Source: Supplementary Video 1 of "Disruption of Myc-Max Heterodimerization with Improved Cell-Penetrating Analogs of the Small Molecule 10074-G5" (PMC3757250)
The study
The authors work with 10074-G5, a small molecule that disrupts the pairing of the Myc oncoprotein with Max, its analog JY-3-094, and esters of JY-3-094 designed as pro-drugs. They compare how these compounds behave in test-tube assays and in living cells.

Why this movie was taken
It belongs to the live-cell confocal imaging of these compounds in adherent human embryonal kidney (HEK293) cells. Grey is the transmitted-light (DIC) image; green is presumably the compound's own fluorescence (488 nm excitation), with no other stain mentioned. In the related experiments, compound was added to the medium at 10 µM, images were taken at least every 5 min, and at 200 min the cells were washed and kept in compound-free medium. Z stacks covered 20 µm in 12 slices, with a 20x objective, at 37 °C. The file has no caption: which compound is shown, whether more than one is shown, and when any wash occurs are unsure. The last frame is labelled 960 min. No scale bar is given.

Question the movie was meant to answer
Does green signal appear in or leave the cells over time, when, and where within them?

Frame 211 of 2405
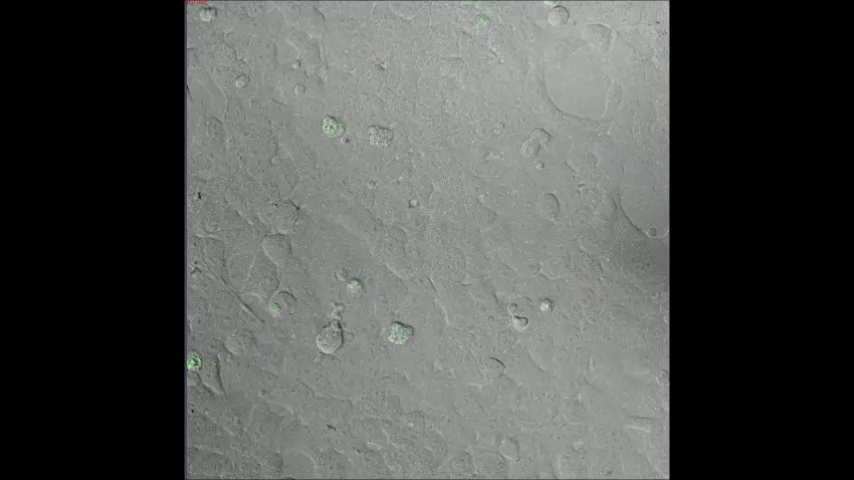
HEK293 cells form a nearly continuous adherent sheet here, with flat, closely apposed cells bordering a few smooth-edged, cell-free gaps. In such cells Myc pairs with Max in the nucleus, and the dimer binds DNA to drive growth genes. An inhibitor of that pairing must therefore cross the plasma membrane and reach the nucleus. JY-3-094 is held back by its ionizable carboxylic acid, and masking that acid as an ester improves uptake (PMC6337544); intracellular esterases could then release the parent acid and hold it inside. The opening cards name the compound as 3jc-91-2 and mark this view as "Before Add", so it is the pre-compound baseline.

The intact sheet carries almost no detectable signal. Fluorescence is confined to a handful of cells or cell remnants, most clearly rounded, coarsely granular ones that are probably dying or dead. With no compound yet added, this is most likely autofluorescence. Rounding alone does not predict it: a similarly granular neighbour and several smooth round cells, some perhaps dividing or loosely attached, remain dark. These few bright cells set the background and are not evidence of uptake.

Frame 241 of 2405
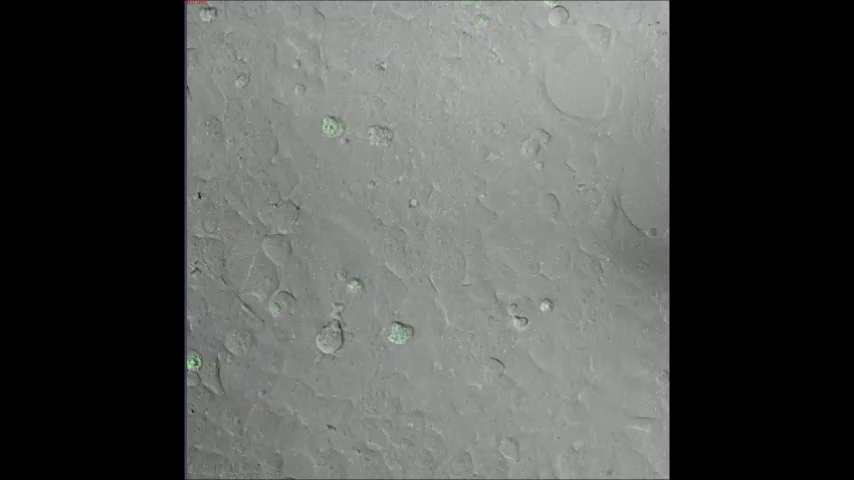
The HEK293 cells are still in their pre-dose state, and no new time passes for them: the same single image is held on screen. The flat cells carry no detectable signal, and the same few granular, rounded cells and fragments are the only fluorescent ones. Their apparent steadiness says nothing about whether they gain or lose signal, because nothing new was recorded.

The held view does allow a closer look at the background. Signal is speckled within the granular cells, and one equally granular neighbour is dark, so dying material varies in its autofluorescence. One smooth, rounded cell has a small fluorescent body at its edge, possibly an engulfed or attached fragment of a dead cell. Since no compound has been added, this is not entry through that cell's membrane.

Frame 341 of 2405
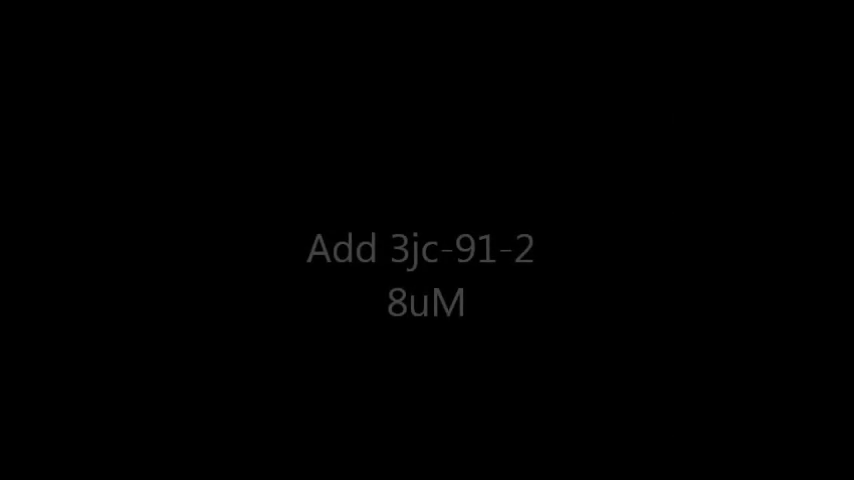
The HEK293 cells reach the end of their baseline: the one pre-dose image stays up until a title card marks the addition of 3jc-91-2 at 8 µM, slightly below the related protocol's 10 µM. The flat cells in that image are dark, and the few granular cells carry signal before any compound is present, most likely autofluorescence of dying or dead material. It sets the background against which uptake must be judged, though a single image cannot show whether it is stable.

3jc-91-2 is described elsewhere as a more potent analog of 10074-G5 (PMC4599242); whether it counts as an ester pro-drug of JY-3-094 is not stated in the movie. The parent molecule carries a nitrobenzofurazan group, and amino-substituted forms of this fluorophore typically glow weakly in water and more strongly in lipid or protein pockets. If the compound enters, membranes and lipid-rich organelles could brighten most, so intensity may not map concentration directly. No cellular response is visible yet.

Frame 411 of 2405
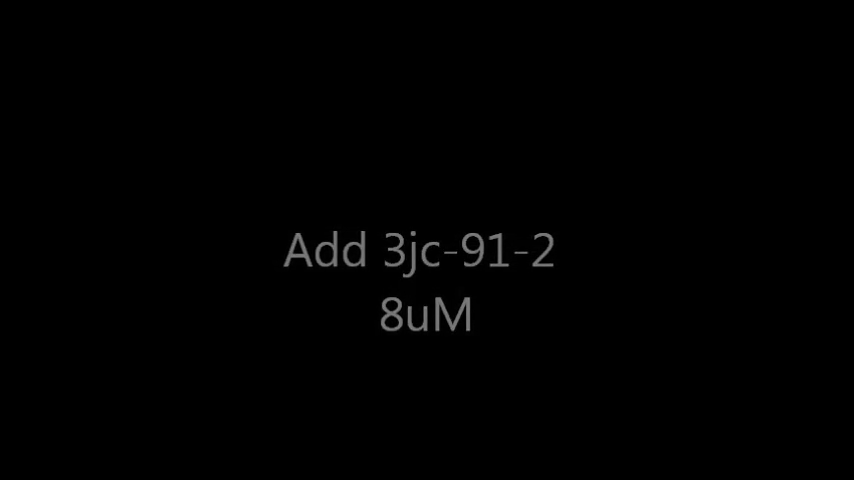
The HEK293 cells are out of view for this whole interval, because the card announcing 8 µM 3jc-91-2 stays up, so neither uptake nor a cellular response can be judged. The card's length also says nothing about how long the cells have been exposed, so early entry could already be under way when they return.

The first view of the sheet can help separate routes of entry. A compound that diffuses through membranes should brighten nearly all cells together, probably within minutes, whereas endocytosis would more likely give scattered puncta that build up slowly. A signal limited to the already bright granular cells would suggest that healthy membranes keep the compound out, or that it enters but stays too dim to detect. If esterases trap a released acid, signal could keep rising after the ester itself has equilibrated, although binding to lipid or protein could look similar.

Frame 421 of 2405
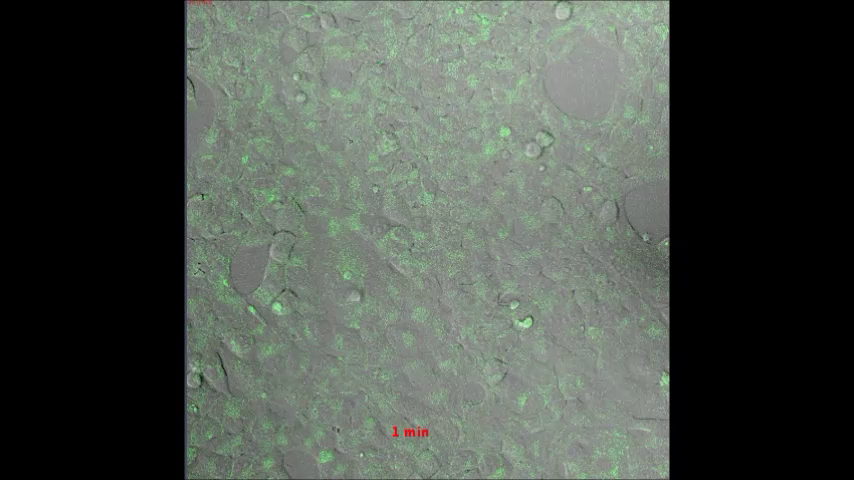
The HEK293 cells take up or bind 3jc-91-2 almost at once: by the movie's own 1 min mark, compound signal covers most of the previously dark sheet. Such fast, widespread labelling favours passive partitioning into and across membranes over slow endocytosis, and shows that healthy cells do not keep the compound out as a whole. Signal sitting only in the plasma membrane cannot yet be excluded.

The labelling does not spread out from the pre-dose bright cells. Most of those granular cells are no longer in view, perhaps washed off when compound was added, whereas some rounded cells or bodies that were dark or weak before now rank among the brightest. The cell-free gaps stay nearly dark although the same medium should fill them, so the signal depends on cells. Cells may concentrate the compound, or the fluorophore may brighten in their lipid and protein; both are likely. Several smooth, rounded cells remain dim, perhaps because they lie outside the best-sampled depth or bind less. The granular patches do not resolve nucleus from cytoplasm, so access to Myc–Max remains untested.

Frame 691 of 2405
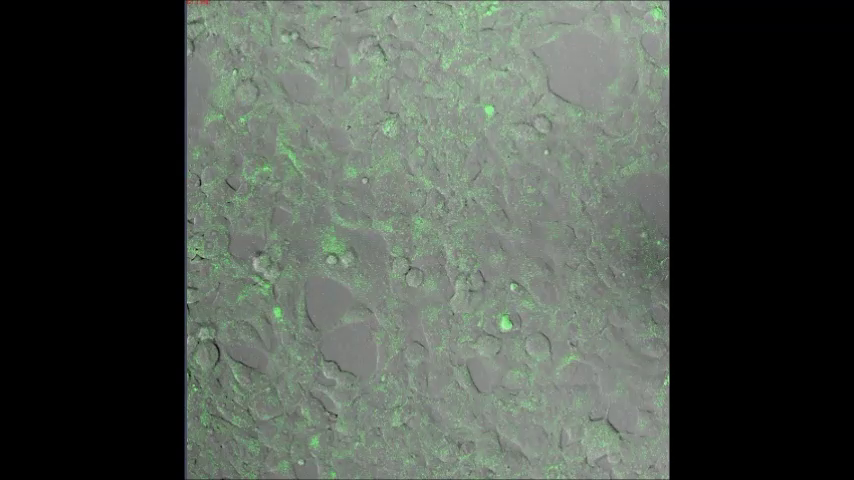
The HEK293 cells load with 3jc-91-2 quickly and then hold it: apparent signal falls by about half between 1 and 21 min, recovers by about 61 to 71 min, and ends only slightly above its 1 min level at 91 min. The dip is most likely a focus shift, because fine cell detail softens and sharpens with it and a bright rounded body dims and recovers too. The return therefore does not by itself show slow trapping by esterases, and any real accumulation is small. Signal becomes patchier, in streaks and granular clusters, suggesting membranes or organelles more than an even cytosolic pool; nuclear entry remains unresolved. Two bright, rounded bodies, probably dead or dying cells, stay among the strongest sources.

Cells also divide with compound present. A smooth cell that has been round for tens of minutes becomes two touching lobes at about 66 min and the pair then flattens; another, round from about 56 min, is two-lobed by 91 min. This fits mitosis and cytokinesis. Around 41 to 61 min neighbouring cells pull apart to open two gaps with a thin labelled strip between them, while an older gap narrows, so the sheet stays motile.

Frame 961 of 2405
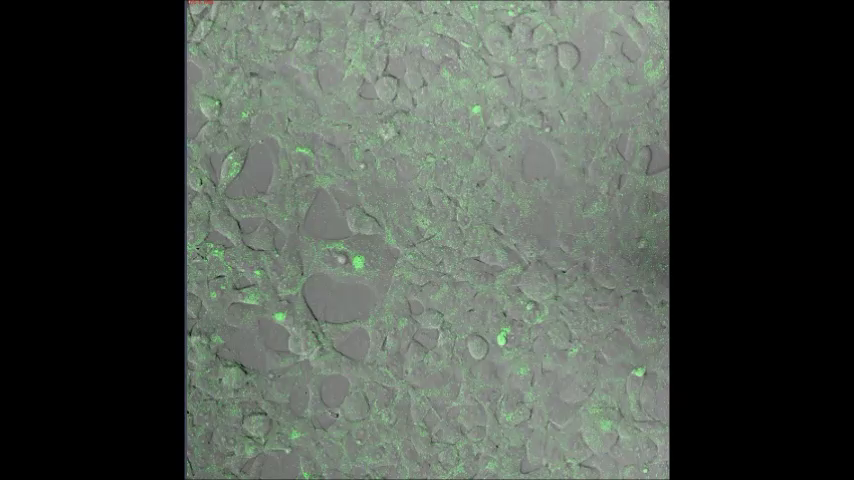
The HEK293 sheet stays at a plateau from about 96 to 181 min: granular 3jc-91-2 signal persists, with some streaks dispersing and no further rise overall. That fits uptake balanced by loss, or filled binding sites, and argues against continuing accumulation across the sheet.

One small rounded body breaks from this pattern. It starts as dim as its neighbour, then brightens progressively from about 120 min into one of the strongest sources while the neighbour stays dim. It is probably a dying cell or fragment whose leaky membrane exposes new binding sites, though engulfment or autofluorescence is possible. Around it, a broad, flat cell keeps granular signal clustered centrally while its thin margins stay dim, suggesting organelles near the nucleus, although thickness contributes.

The sheet keeps remodelling: cells fill the large older gap, the lower of the paired gaps shrinks, and new gaps open nearby, one of them along the far side of the broad cell. Several smooth cells round up where the large gap closes, and one remains round at the end, perhaps in mitosis. Cells therefore remain motile, with no wholesale detachment.

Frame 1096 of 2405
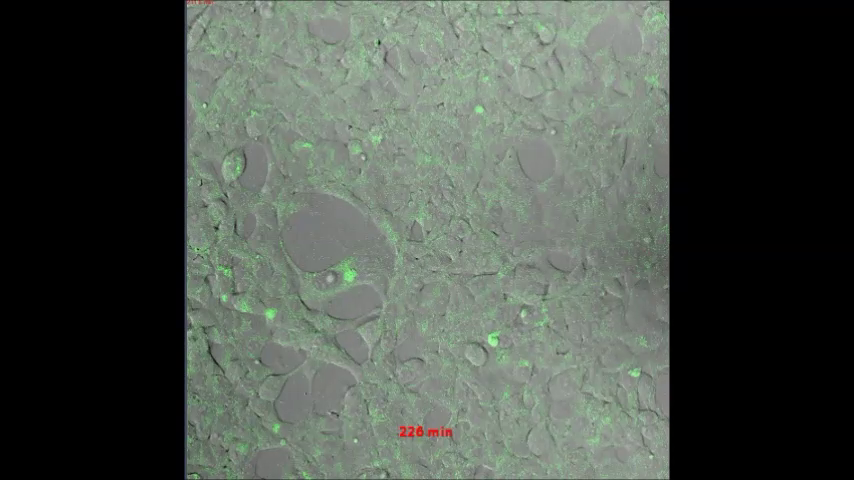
The HEK293 sheet keeps its 3jc-91-2 signal to 226 min without a clear further rise or a broad fall, which supports a plateau. The related protocol washed at 200 min. No wash is marked here, so this persistence cannot yet be taken as retention after the compound is removed.

A cell completes what looks like division during exposure: the smooth rounded cell near the closed large gap becomes two-lobed at about 186 min, and by about 191 to 196 min two smaller round cells sit side by side before flattening. Compound in the sheet therefore does not stop this cell from finishing mitosis.

Cell rearrangement continues. The broad, flat cell shifts into the former upper gap of the pair, which narrows, while the newer gap on the cell's other side widens quickly and then more slowly. The cell's granular cluster and both rounded bodies travel with it, so its signal is cell-associated and the bodies are probably attached or engulfed; the dim one has still not filled. Two more gaps nearby enlarge but stay divided by a thin strand, probably a stretched cell process. Smooth, curved gap margins suggest tension as cells retract and migrate.

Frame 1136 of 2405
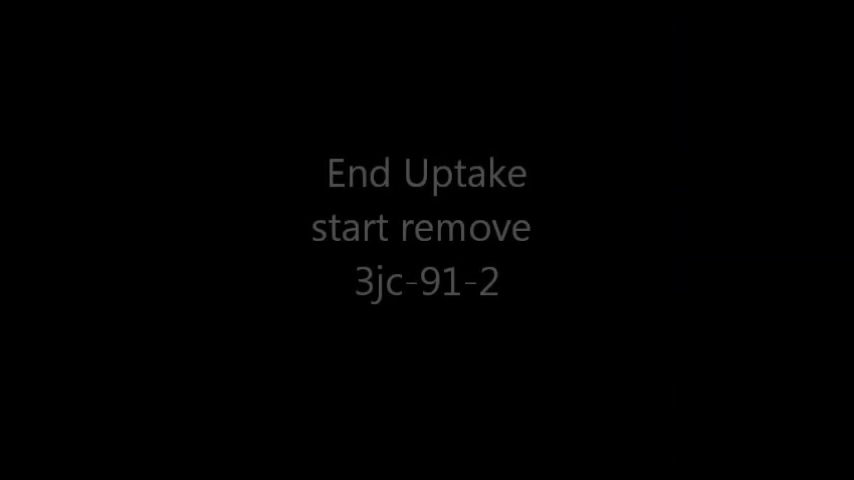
The HEK293 cells reach the end of loading with their 3jc-91-2 signal intact at 226 min, unchanged in the last view before a card announces that uptake has ended and removal begins. This settles the doubt about an earlier wash: the plateau most likely formed with compound still in the medium, so it reflects balanced entry and loss or filled binding sites, not retention.

No cells are visible under the card, so loss has not yet been seen. Removal reverses the gradient across the plasma membrane. Freely exchanging compound should leave about as fast as it entered, dimming most of the sheet within minutes. A charged acid released by esterases, or tightly bound compound, should leave more slowly, and a mixture could give a fast drop followed by a persistent remainder. Signal in the cells bright before dosing would not count as retention, because it is probably autofluorescence.

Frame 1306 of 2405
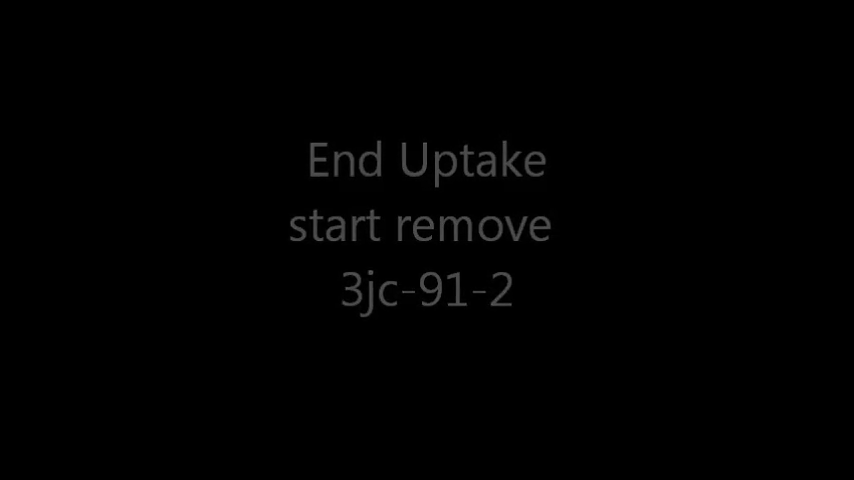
The HEK293 cells stay out of view for the whole interval, because the card marking the end of uptake and the start of 3jc-91-2 removal never lifts. Neither loss nor retention of the compound can be judged, and the card's length says nothing about how long the cells have been in compound-free medium.

When the sheet returns, a drop in signal would show that compound leaves but not by which route. Besides diffusing out, an acid released by esterases could be exported, since in many cells multidrug-resistance proteins pump out organic anions. Persistent signal would not prove trapping of the acid either, because lipid-bound compound could remain if washing is incomplete. The wash itself might also dislodge weakly attached cells, so loss of compound is best judged in flat cells that stay in place.

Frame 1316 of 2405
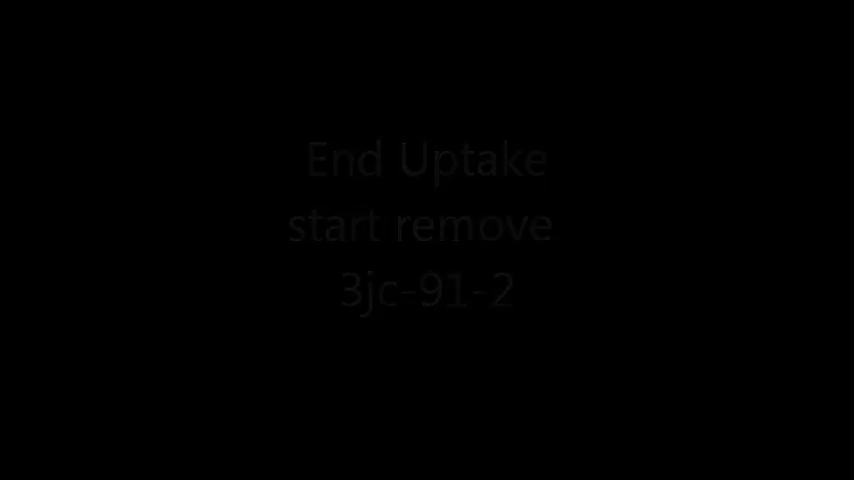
The HEK293 cells are still out of view while the removal card fades out, so this interval shows neither loss nor retention of 3jc-91-2. The fade is an edit, not efflux. If the sheet also fades in, its first dim views should not be read as compound leaving.

The last loaded view, at 226 min, remains the reference for what follows. Where the signal falls may tell as much as how fast. If the granular clusters are lipid-rich organelles acting as a reservoir, they would probably dim more slowly than the thin cell margins, as compound passes from organelle to cytosol and then out across the plasma membrane. A uniform fall in all regions would instead suggest one freely exchanging pool. The bright, rounded bodies are a poor guide, because dead material may bind compound differently from living cells.

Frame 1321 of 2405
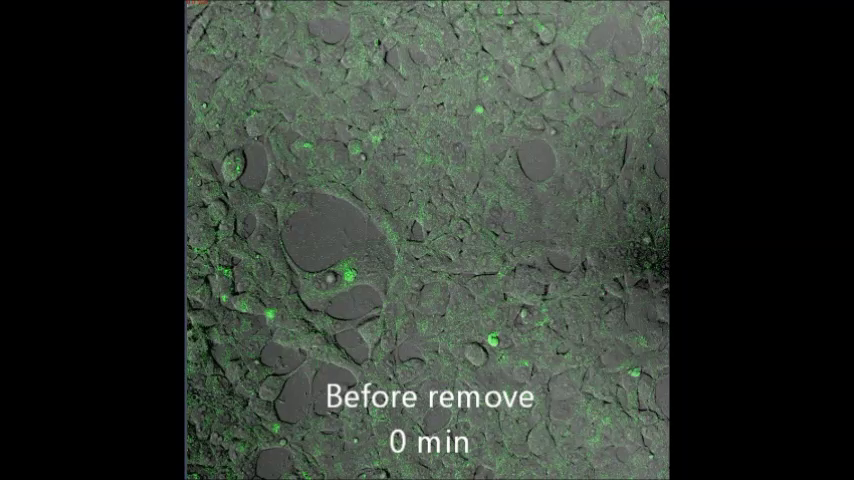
The HEK293 cells return in their loaded state, labelled "Before remove, 0 min", but this is the 226 min image again, shown darker and with stronger contrast. It is therefore not a new time point: the cells, gaps and bodies coincide exactly, and the compound signal itself is nearly unchanged. The 226 min view remains the baseline for loss, and the movie does not show how much time separates it from the wash.

The same cells can be followed into the removal phase. The broad, flat cell still lies between the large gap and the smaller one, carrying the bright rounded body and its dim neighbour, and a thin strand still divides two gaps nearby. Its granular signal and thin, dim margins offer a test of organelle storage against one freely exchanging pool. The bright bodies remain poor guides. The darker rendering makes the labelled sheet stand out more, so the next change should be judged against the original 226 min view. No efflux, retention or nuclear entry is shown yet.

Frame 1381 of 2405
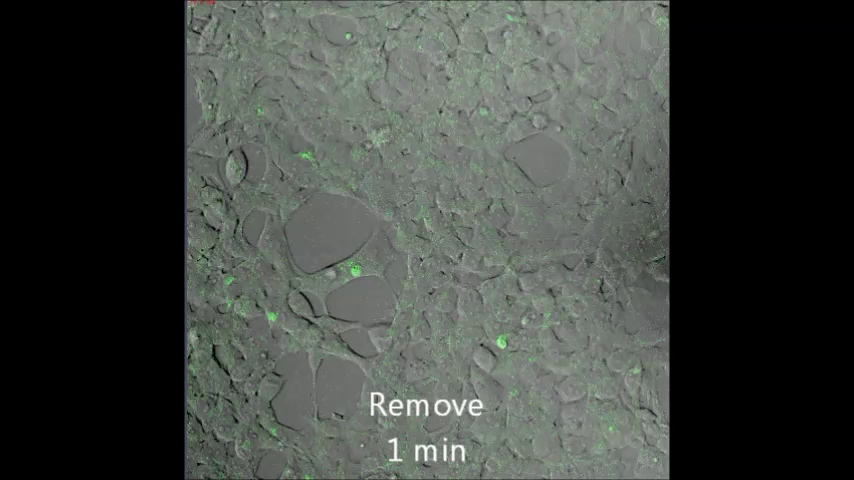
The HEK293 cells lose about half of their on-screen 3jc-91-2 signal at the wash: by "Remove, 1 min" the sheet is clearly dimmer than at 226 min, yet many cells keep granular signal. A quick partial drop fits a freely exchanging pool leaving down the reversed gradient, with a remainder bound to lipid or protein, or trapped as released acid. Cell outlines stay crisp, so lost focus is unlikely to explain most of the drop, though display changes make the fraction approximate.

The broad, flat cell loses much of the granular signal around its bright body, so its central pool is not wholly locked in place. The body itself stays among the strongest sources, while a few other bright bodies fade, suggesting these hold exchangeable compound too.

The cells also retract: the smaller gap beside the broad cell more than doubles in area, and the two strand-divided gaps and another farther off widen. The loaded view it is compared with is the 226 min image, so these changes may have taken longer than the one minute on the label. Medium exchange and cooling could have triggered contraction or weakened adhesion.

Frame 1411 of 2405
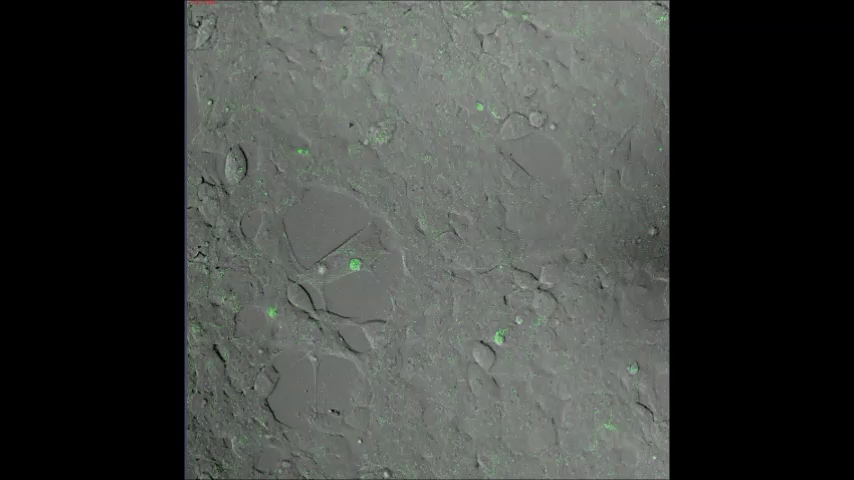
The HEK293 cells keep losing 3jc-91-2 after the first drop: granular signal thins across most of the sheet, leaving sparse specks, faint patches and a few bright bodies. Much of what I called a bound or trapped remainder is therefore still exchangeable, probably leaving more slowly from membranes or organelles, or as released acid by export. Flatter cell relief suggests that a focus change adds to the dimming, but several rounded bodies stay bright and sharp, so a general loss of detection is unlikely to explain it all.

The broad, flat cell keeps only faint signal around its bright body, which argues against a locked organelle store. The body itself persists, probably as dead material binding compound tightly or autofluorescing, and its dim neighbour stays unfilled.

That cell also narrows: its edge on the upper gap pulls nearly straight, as if under tension, and the lower gap appears to extend around its flank. Washing or ongoing contraction could cause this.

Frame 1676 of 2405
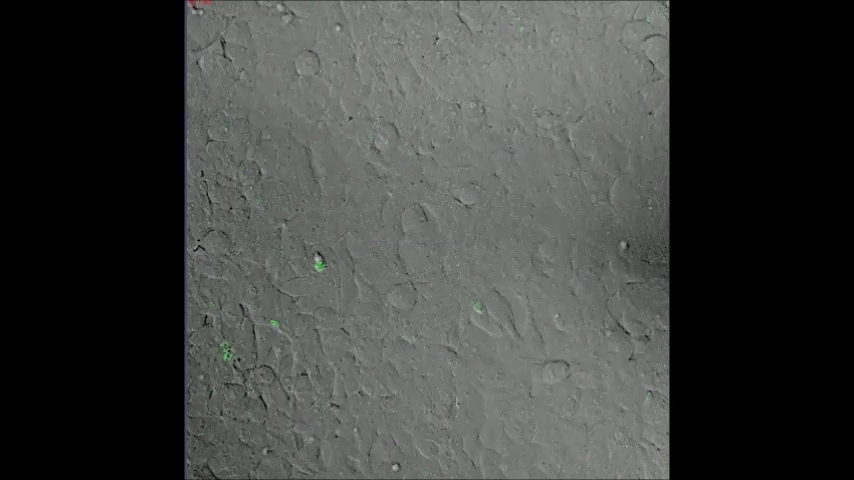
The HEK293 sheet clears nearly all its visible 3jc-91-2: signal falls to about a tenth of the loaded level by roughly 31 min of removal and to a few percent before the 120 min mark. The remainder was therefore mostly exchangeable, and healthy cells show no large, lasting trapped pool, though a dim acid or quenched compound could escape detection. Photobleaching may contribute, but several bodies stay bright.

The broad, flat cell lets go of one side, rounds into a ball still carrying both bodies by about 21 to 31 min, becomes lobed and blebbed at about 36 to 41 min, then respreads from about 51 min. This could be contraction after the wash or a mitosis; two daughters cannot be separated with confidence. The strand between two gaps disappears early, and then cells spread across the gaps and close the sheet, so the retraction was reversible.

The bright bodies differ. The one on the rounding cell persists, suggesting tight binding, and ends up touching its still-dim neighbour. A granular cluster among crowded cells becomes distinct only at about 11 to 16 min, so it probably moved into focus or arrived there, while another isolated body fades away.

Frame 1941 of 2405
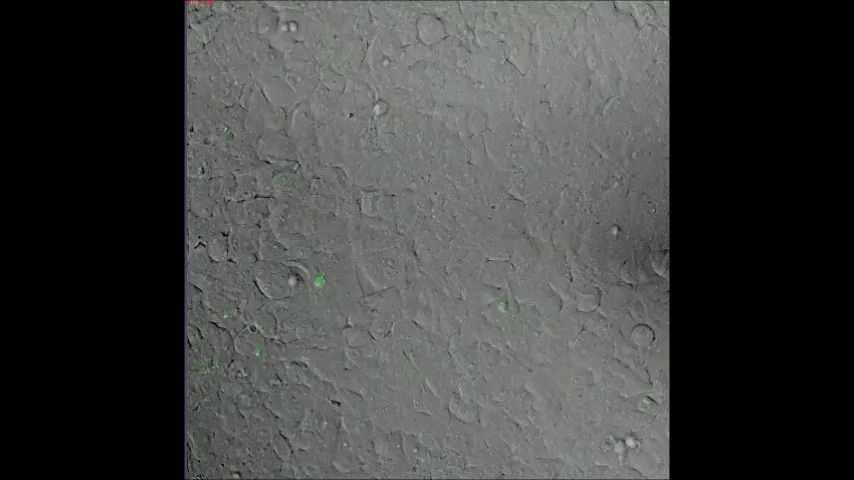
The HEK293 sheet stays essentially cleared of 3jc-91-2, past the movie's 420 min mark after removal. Fine cell detail is as sharp as during loading, so lost focus does not explain the dark sheet. With no general signal returning, there is no sign of a hidden pool re-emerging, though a dim or quenched remainder is still possible.

A cell divides beside the bright body. It rounds up from about 265 min, stays smooth and sharply outlined for some 25 min with a band across its middle, probably the aligned chromosomes, then pinches into a figure of eight at 295 min. Separate lobes at 300 min flatten back into the sheet within about 10 min. This is mitosis and cytokinesis, and it shows that the cells still cycle after the compound has left. Without a control it says nothing about Myc activity.

The surviving sources keep diverging. The bright body barely fades, whereas the granular cluster among crowded cells spreads and dims, perhaps as dead material breaks up or is digested, or leaves focus. The bright body's neighbour moves away after 300 min and stays dim, so their contact passed no detectable signal and they are probably not fixed together.

